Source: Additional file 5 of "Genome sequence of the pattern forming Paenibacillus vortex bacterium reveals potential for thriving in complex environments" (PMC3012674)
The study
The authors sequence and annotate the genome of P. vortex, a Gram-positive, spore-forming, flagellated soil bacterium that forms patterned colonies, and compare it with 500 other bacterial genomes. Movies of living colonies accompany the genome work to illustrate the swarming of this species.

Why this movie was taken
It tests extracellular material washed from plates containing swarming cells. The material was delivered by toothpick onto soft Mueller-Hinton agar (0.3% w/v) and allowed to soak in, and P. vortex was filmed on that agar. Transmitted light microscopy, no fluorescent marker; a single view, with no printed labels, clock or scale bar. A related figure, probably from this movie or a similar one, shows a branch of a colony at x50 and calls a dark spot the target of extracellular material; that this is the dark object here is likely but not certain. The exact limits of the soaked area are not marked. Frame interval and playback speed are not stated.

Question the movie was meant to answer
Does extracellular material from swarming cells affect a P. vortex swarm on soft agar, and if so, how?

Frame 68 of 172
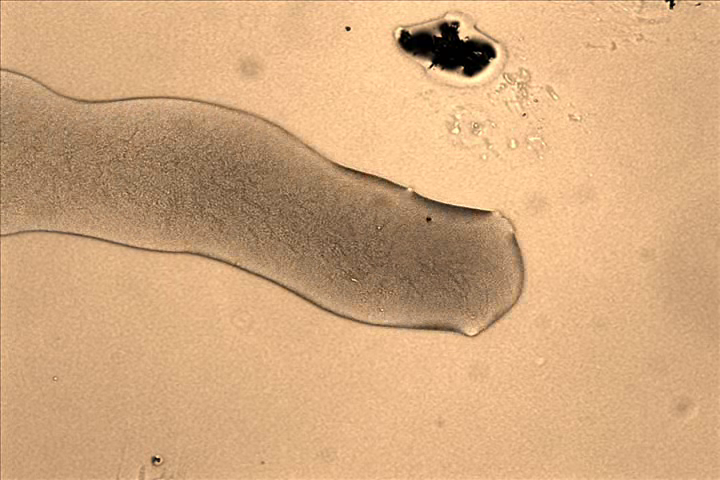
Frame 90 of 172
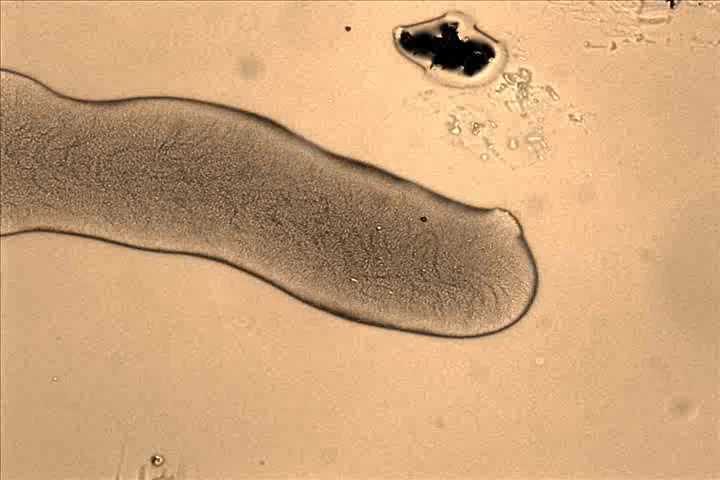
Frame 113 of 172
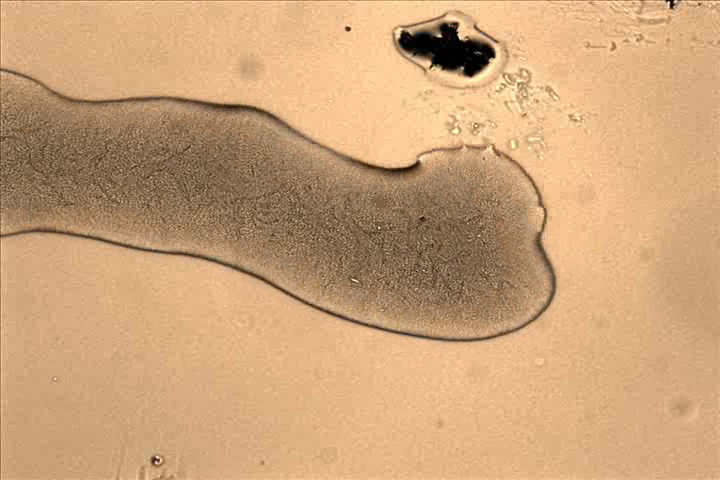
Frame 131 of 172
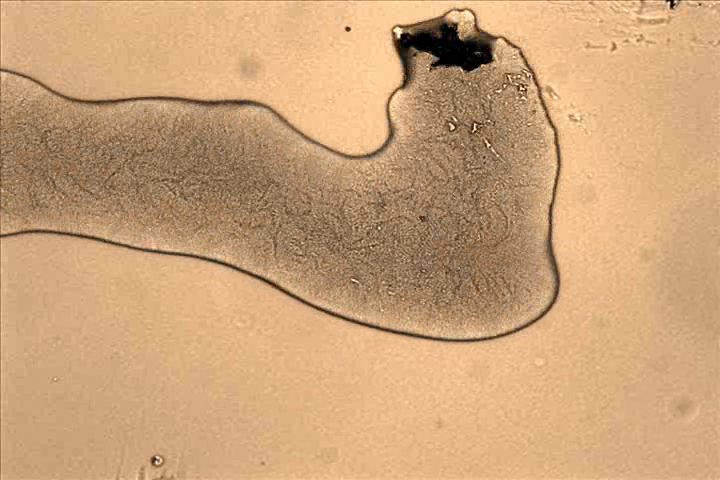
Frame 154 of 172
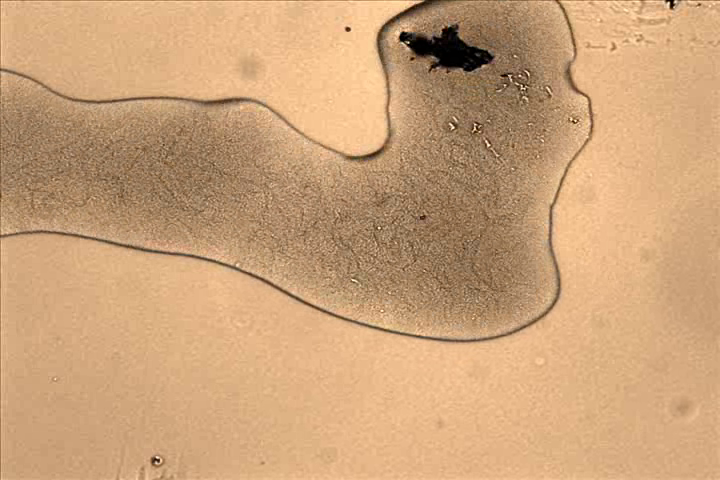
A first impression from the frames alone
A stalled branch opens a new front on its flank and turns sharply onto the probable target. Seen: the tip only creeps from about frame 68. At frame 93 a pale lobe breaks through the flank facing the object. It merges with the caught corner by about frames 102-107, reaches the residue by 113, bridges to the object by 127 and surrounds much of it by 131. The turn is roughly a right angle to the old heading and starts before any contact with the object. Inference: the soaked material promotes local expansion, by sensing or by easier wetting. The lobe also begins beside a pinned corner, so chance depinning remains possible in this single branch.

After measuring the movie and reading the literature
Swarm branch spreads sideways toward extract mark
In one filmed branch, a tongue of bacteria that had nearly stopped broke out of the side facing a mark left with swarm washings and spread over it, an event the authors already show and whose cause, liquid wetting or cells sensing the extract, neither of their two extract movies can settle.

No filmed control carries a mark without extract, so what drives this turn cannot be tested here. What can be seen is one event in one branch, with a looser repeat in the one other extract movie.

Paenibacillus vortex crawls over soft agar as a fluid-filled tongue of cells held by a steep, dark edge. The tip slowed from 4.7 to 0.68 px per stored frame. A pale bulge then broke through the flank facing the dark object, first visible at frame 92. That flank sped up from 0.16 to 2.8 and then 4.0 px per frame while the opposite flank stayed near 0.1, and two thirds of the area gained by frame 121 was on the facing side. Growth swung from about 0 to 84 degrees, beginning 103-110 px short of the object, which was reached at 124-125. The stage did not drift.

The first reader's inference, sensing or easier wetting, is reasonable but unproved. I favour local wetting, at about 60%. The lobe's edge turns pale and its body is clearer than the trunk until it fills. In the sister movie a dark dome bursts 64-87 px before the nearest mark and spreads to both sides. The published outline there places extract well beyond the marks, and the 2008 paper calls such marks toothpick damage. Starting before contact with the object therefore need not mean acting at a distance from the extract.

Several measurements go against or limit this. Edge paleness tracks speed weakly during the lobe and with the opposite sign at all other times. The second branch did not stall, and its growth was only mildly one-sided, 11,721 against 8,485 px. In this movie the branch first veered off the object in 6 of 8 early steps, which speaks against simple attraction, but the other branch bent nearer its lower mark and a later finger curved to the upper one. Sensing (about 20%) and chance depinning (about 15%) stay open.

The finding is not new. Figure 5A is stills of this movie, and the text says swarms turn towards added material. The 2008 study described the dispersal, found detergent activity, left the cause open and mentioned a negative toothpick control. In B. subtilis, surfactin or detergent thins the near side of a colony and draws it past the source. What is left is timing, a side comparison, and a caution that the published turn is not yet evidence of collective steering.

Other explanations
1. Chemotactic sensing of extract (authors' later reading), about 20%, possibly alongside wetting. For: 1 of 1 turn here starts 103-110 px before contact and ends at the mark; in Additional file 6 a finger later curves to the second mark, and early advance there, though scattered (-61 to +7 deg), lies nearer the lower mark's bearing (-3 to -12) than the upper's (20 to 38). Against: in this movie the branch first veered off the object (6 of 8 steps). That evidence is weak, because the extract limits are unmarked and the veering does not cleanly repeat.
2. Chance depinning without any role for extract, about 15%. For: one branch; pale corners form and heal on both flanks at frames 27-84, and the lobe is near such a corner. Against: far flank stays near 0.1 px/frame while the facing flank reaches 2.8-4.0; 2 of 2 extract movies show pale spreading; toothpick control reported negative but not shown.
3. Capture by the mark's own meniscus: likely for the last step at 124-125, not for frames 92-113 with a 48-103 px gap. As the cause of the lobe, about 3%.
4. Artefact (drift, splice, compression), under 2%: stable stage and continuity over neighbouring images.

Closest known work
Nearest: PMC2268691 (Ingham and Ben-Jacob 2008; opened, matching passages read; its figures not viewed). Same: P. vortex snake on 0.3% MH agar, swarm extract by toothpick, mass disperses into the extract, then grows and extends in a new direction by 60 s (Fig. 4 caption). It leaves chemotaxis against detergent open and suggests surfactin. It may use the same recordings. Left over: front-by-front timing and the side comparison.
PMC4616241 (B. subtilis 2015; opened, passages read). Same: a surfactin disc 1.5 cm away made the near side thin (100 to 14 um) and run past the disc; NP-40 and Triton similar, water gave no tendrils. Differs: hours and centimetres, other species, tendrils on the far side.
PMC10327653 (P. aeruginosa surfactant flow; opened, passages read): sensing and fluid-mechanics models both live.
PMC10802355 (not opened; abstract start only): exogenous surfactants enable P. aeruginosa surface motility.

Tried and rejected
Pale edges as a general sign of fast advance: fails outside the lobe. Stall as a required step: absent in Additional file 6. Veering away as a rule: in Additional file 6 early advance is scattered about a path nearer the lower mark. Mark distances printed for Additional file 6 in a check used wrongly placed points; a check replaces them. Splice or drift: rejected for this movie; Additional file 6 shifts by up to 1.9 px vertically, too little to matter. The pinned point seen at frames 62-80 as the lobe's origin: healed by frame 84 and near x 409 by eye, not x 448. Real time: not attempted, as playback speed is unstated.

